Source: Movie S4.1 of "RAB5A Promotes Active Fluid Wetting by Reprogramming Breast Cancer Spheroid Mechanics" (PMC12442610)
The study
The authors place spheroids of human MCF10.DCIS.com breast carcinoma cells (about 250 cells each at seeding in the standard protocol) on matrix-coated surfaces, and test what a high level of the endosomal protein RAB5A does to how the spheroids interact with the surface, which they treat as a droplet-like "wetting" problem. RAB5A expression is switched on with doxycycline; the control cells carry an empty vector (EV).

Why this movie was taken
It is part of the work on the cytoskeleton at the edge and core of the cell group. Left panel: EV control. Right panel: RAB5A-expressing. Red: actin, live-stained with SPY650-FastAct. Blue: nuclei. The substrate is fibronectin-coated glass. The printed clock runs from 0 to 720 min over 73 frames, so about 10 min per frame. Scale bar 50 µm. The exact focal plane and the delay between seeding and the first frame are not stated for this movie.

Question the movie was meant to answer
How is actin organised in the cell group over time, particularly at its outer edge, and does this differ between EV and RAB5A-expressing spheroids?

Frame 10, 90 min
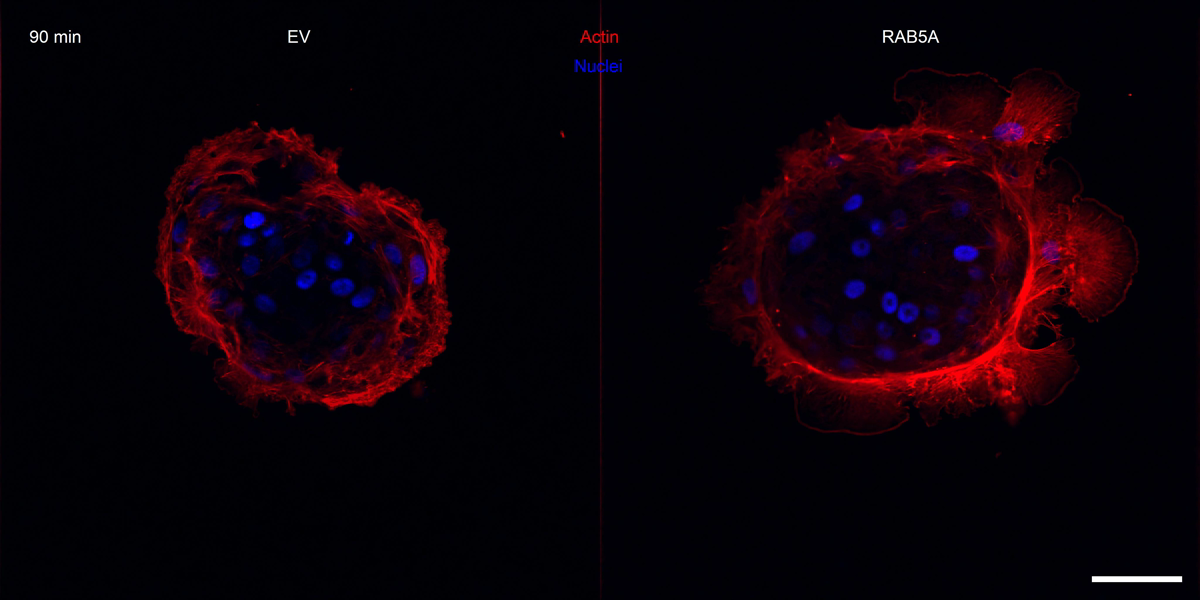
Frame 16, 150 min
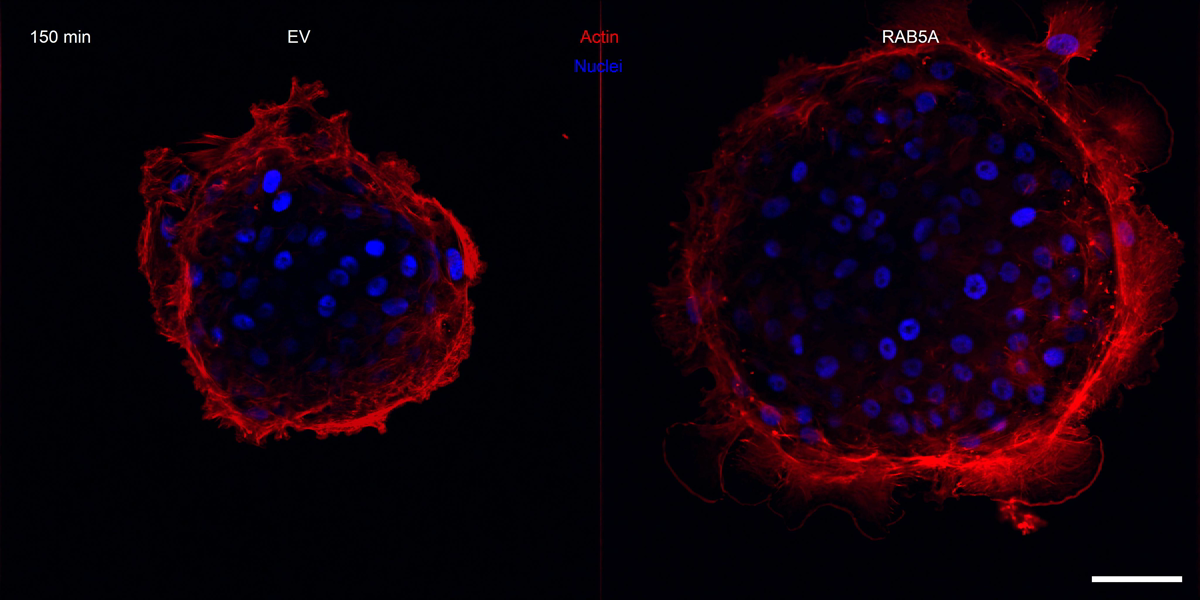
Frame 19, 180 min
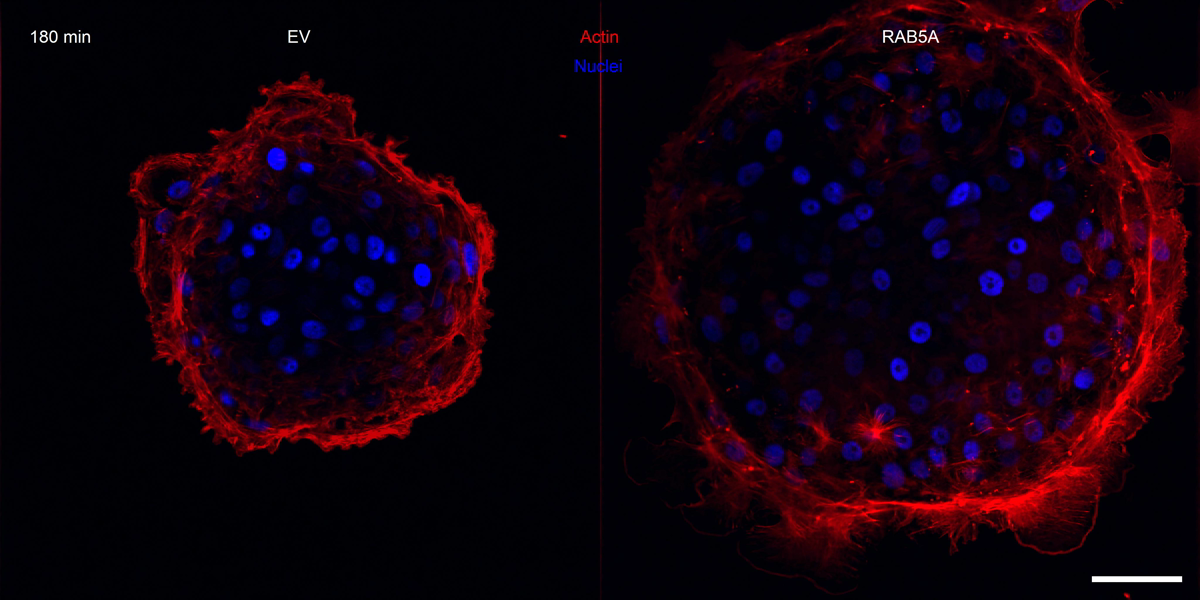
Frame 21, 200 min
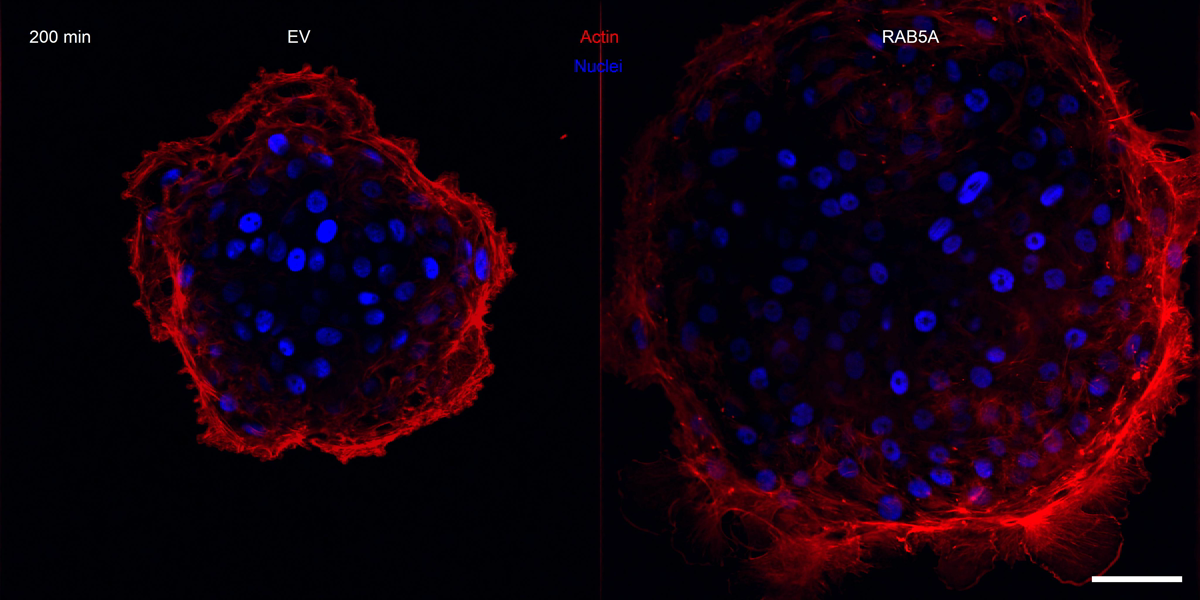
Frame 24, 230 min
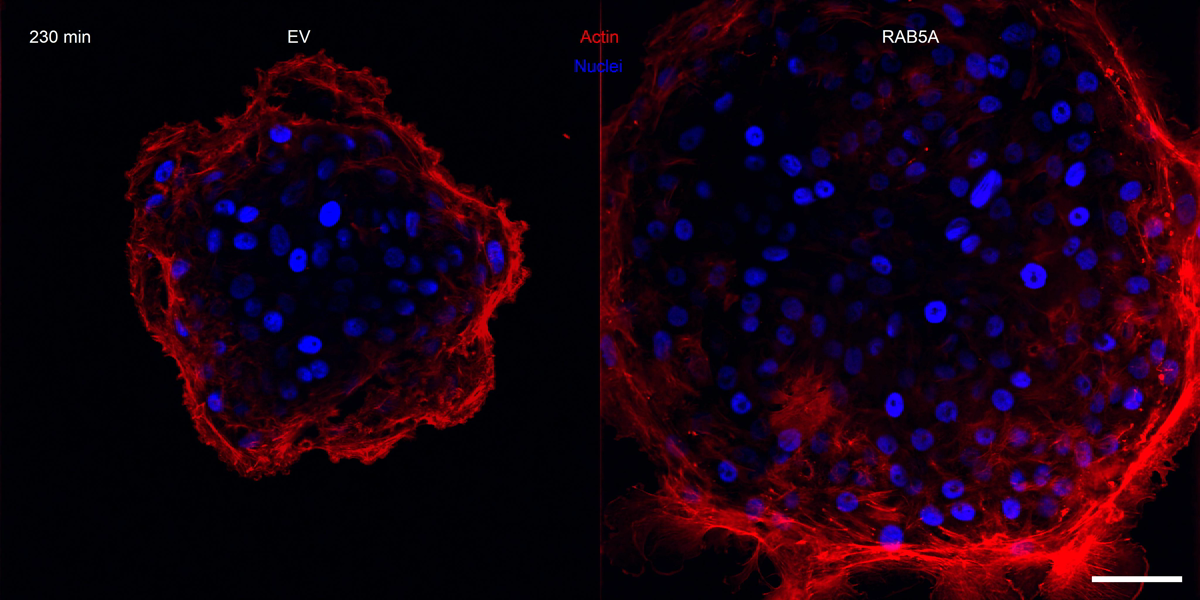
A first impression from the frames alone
The two groups may follow different spreading laws: steady ring speed in RAB5A, area growing roughly linearly in EV. RAB5A ring-bounded core diameters are about 55-60 µm at 20 min and 90 at 40 min (rough sheet readings), then about 150, 220, 270 and 290 at 90, 150, 180 and 200 min (notes). They lie near a straight line of about 1.3 µm/min. EV widths (about 110, 165, 195, 260 and 290 µm at 0, 90, 150, 330 and 430 min) decelerate, and their squares rise roughly in proportion to time. Wetting descriptions of cell aggregates often give area proportional to time for a spreading film. A constant-speed RAB5A front would suggest propulsion by active edge cells rather than slowing droplet-like flow. A steady front also predicts relative interior stretch falling as the sheet enlarges, so part of the later slowdown may be geometric rather than a material change.

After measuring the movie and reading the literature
RAB5A spheroid fronts slow only slightly while spreading
The actin ring of the RAB5A tumour-cell ball in this movie widens at a nearly steady speed, and three RAB5A balls in other movies slow by only about 15-20%, but the control balls do not reliably follow a different law and what drives the motion was not tested.

The first reader proposed two spreading laws: a RAB5A actin ring moving at constant speed, and an EV footprint gaining area at a constant rate, hence active propulsion in RAB5A.

Tests needed and missing: no inhibitor series with radius-time exists among these movies, and the EV contact area is hidden under the ball in brightfield. So the cause is untested and the EV law cannot be checked properly beyond this movie.

In this movie the description holds (1 spheroid per group). The RAB5A ring radius runs from 36 µm at 20 min to 139 at 180 min: 39.5 µm/h, or 1.3 µm/min in diameter. Linear radius misses by 2 µm, linear area by 12. It is not perfectly steady: 32 µm/h in the first hour, about 42 later. EV is linear in area from 0 to 340 min (R² 0.998), its radial speed falling from 16 to 10 µm/h.

Other movies partly agree. I read RAB5A ring edges by hand on a µm grid at eight times from 60 to 400 min. All three fronts slow, but only mildly: 34.9 to 29.4, 41.1 to 32.0 and 41.1 to 35.5 µm/h. Ratios are 0.78-0.86, where linear area would give 0.60-0.64. Linear radius fits better in 3 of 3, though less decisively after 120 min. This reverses my first reading of two automatic trackers, which found strong slowing in S2.1 (0.60-0.68). Their contours sat outside the ring early on. The hand reading is unblinded, so this remains a moderate result.

The contrast with EV is weaker. EV in the same movies gives b of 1.10-1.18 and no clear preference for linear area (an earlier tracker gave 1.00-1.33). RAB5A gives 1.21-1.24. These are close, so 'two laws' is not established; a threefold difference in speed is.

The source paper compares laws itself: EV sublinear, RAB5A about linear in area, on means of 15 spheroids (legend). I could not see Figure S1. Its traction peaks also advance nearly steadily, about 25 against 8 µm/h. Figures 1-5 were opened; none plots the ring radius. Linear area growth of aggregates is established (PMC5691206), including this cell line (PMC11908352).

Left as new: in four single RAB5A spheroids the front is nearer to constant speed than to constant area gain during the first hours. Replicate ring tracking, timed from first contact, would decide it.

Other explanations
1. Two distinct laws, RAB5A constant-speed edge propulsion and EV droplet-like (the reader's): about 15%. For: this movie (1 of 1 pair). Against: mild slowing in 3 of 3 other RAB5A spheroids; EV linear area not clearly preferred in 0 of 3 with the later tracker (2 of 3 with the earlier one). Kinetics cannot name the engine: a permeation-limited film gives area linear in time (PMC5691206), and a droplet model can use a constant basal velocity (PMC11285874).

2. Same law in both, area about linear (the paper's RAB5A statement), with early settling and contour error making it look faster: about 15%. For: automatic trackers in S2.1; weaker separation after 120 min. Against: hand-read edges in 3 of 3, and the actin ring.

3. Fixed focal plane: the ring is partly the contact line of a settling, flattening ball: about 10% as main cause. For: the ring starts at about 28-36 µm and speeds up. Against: steady motion continues to about 150 µm.

Artefact in the main movie (drift, threshold, panel edge): negligible for frames 3-17.

Side claim that relative interior stretch falls with size: arithmetic (about v/R), not tested as a cause of later slowing.

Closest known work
PMC12442610 (source, opened): nearest. Same cells and treatment; area exponents and traction-peak speeds. What is left: the actin-ring radius-time curve, and b about 1.2 rather than 1 in three single RAB5A spheroids over 1-7 h.

PMC11908352 (opened, passages): MCF10.DCIS.com spheroids on fibronectin, IRSp53 knockdown; area fitted as linear over 24 h, solid core melts faster on knockdown. Same line and logic; other gene, no constant-speed claim in the passages read.

PMC5691206 (opened, passages): aggregates on fibronectin, area linear in time, permeation model. Same as EV in this movie; other cells.

PMC11285874 (opened, passages): S180 aggregates, nearly uniform monolayer velocity, constant basal velocity in the model. Like a steady front; confinement study.

PMC4831833 (not opened): edge speeds of epithelial monolayers depend on starting geometry.

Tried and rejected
My first report said two of three RAB5A spheroids slow strongly; that rested on a polar tracker whose contours sat outside the ring early. Rechecked with a path-finding tracker (same bias, smaller) and hand-read edges; the claim is withdrawn. My 'constant 15 µm offset' check could not reveal it, since the bias shrinks with time.
Texture masks leaked into debris: discarded. Checks gave no result.
Log-log exponents rejected (unknown time origin). RAB5A outer footprint after 140 min rejected (panel edge).
EV brightfield: the earlier tracker favoured linear area in 2 of 3 (b = 1.02, 1.33, 1.00), the later one favoured it clearly in 0 of 3 (b 1.10-1.18); treated as unresolved.
Literature searches match titles and abstracts only, so absence is weak evidence.

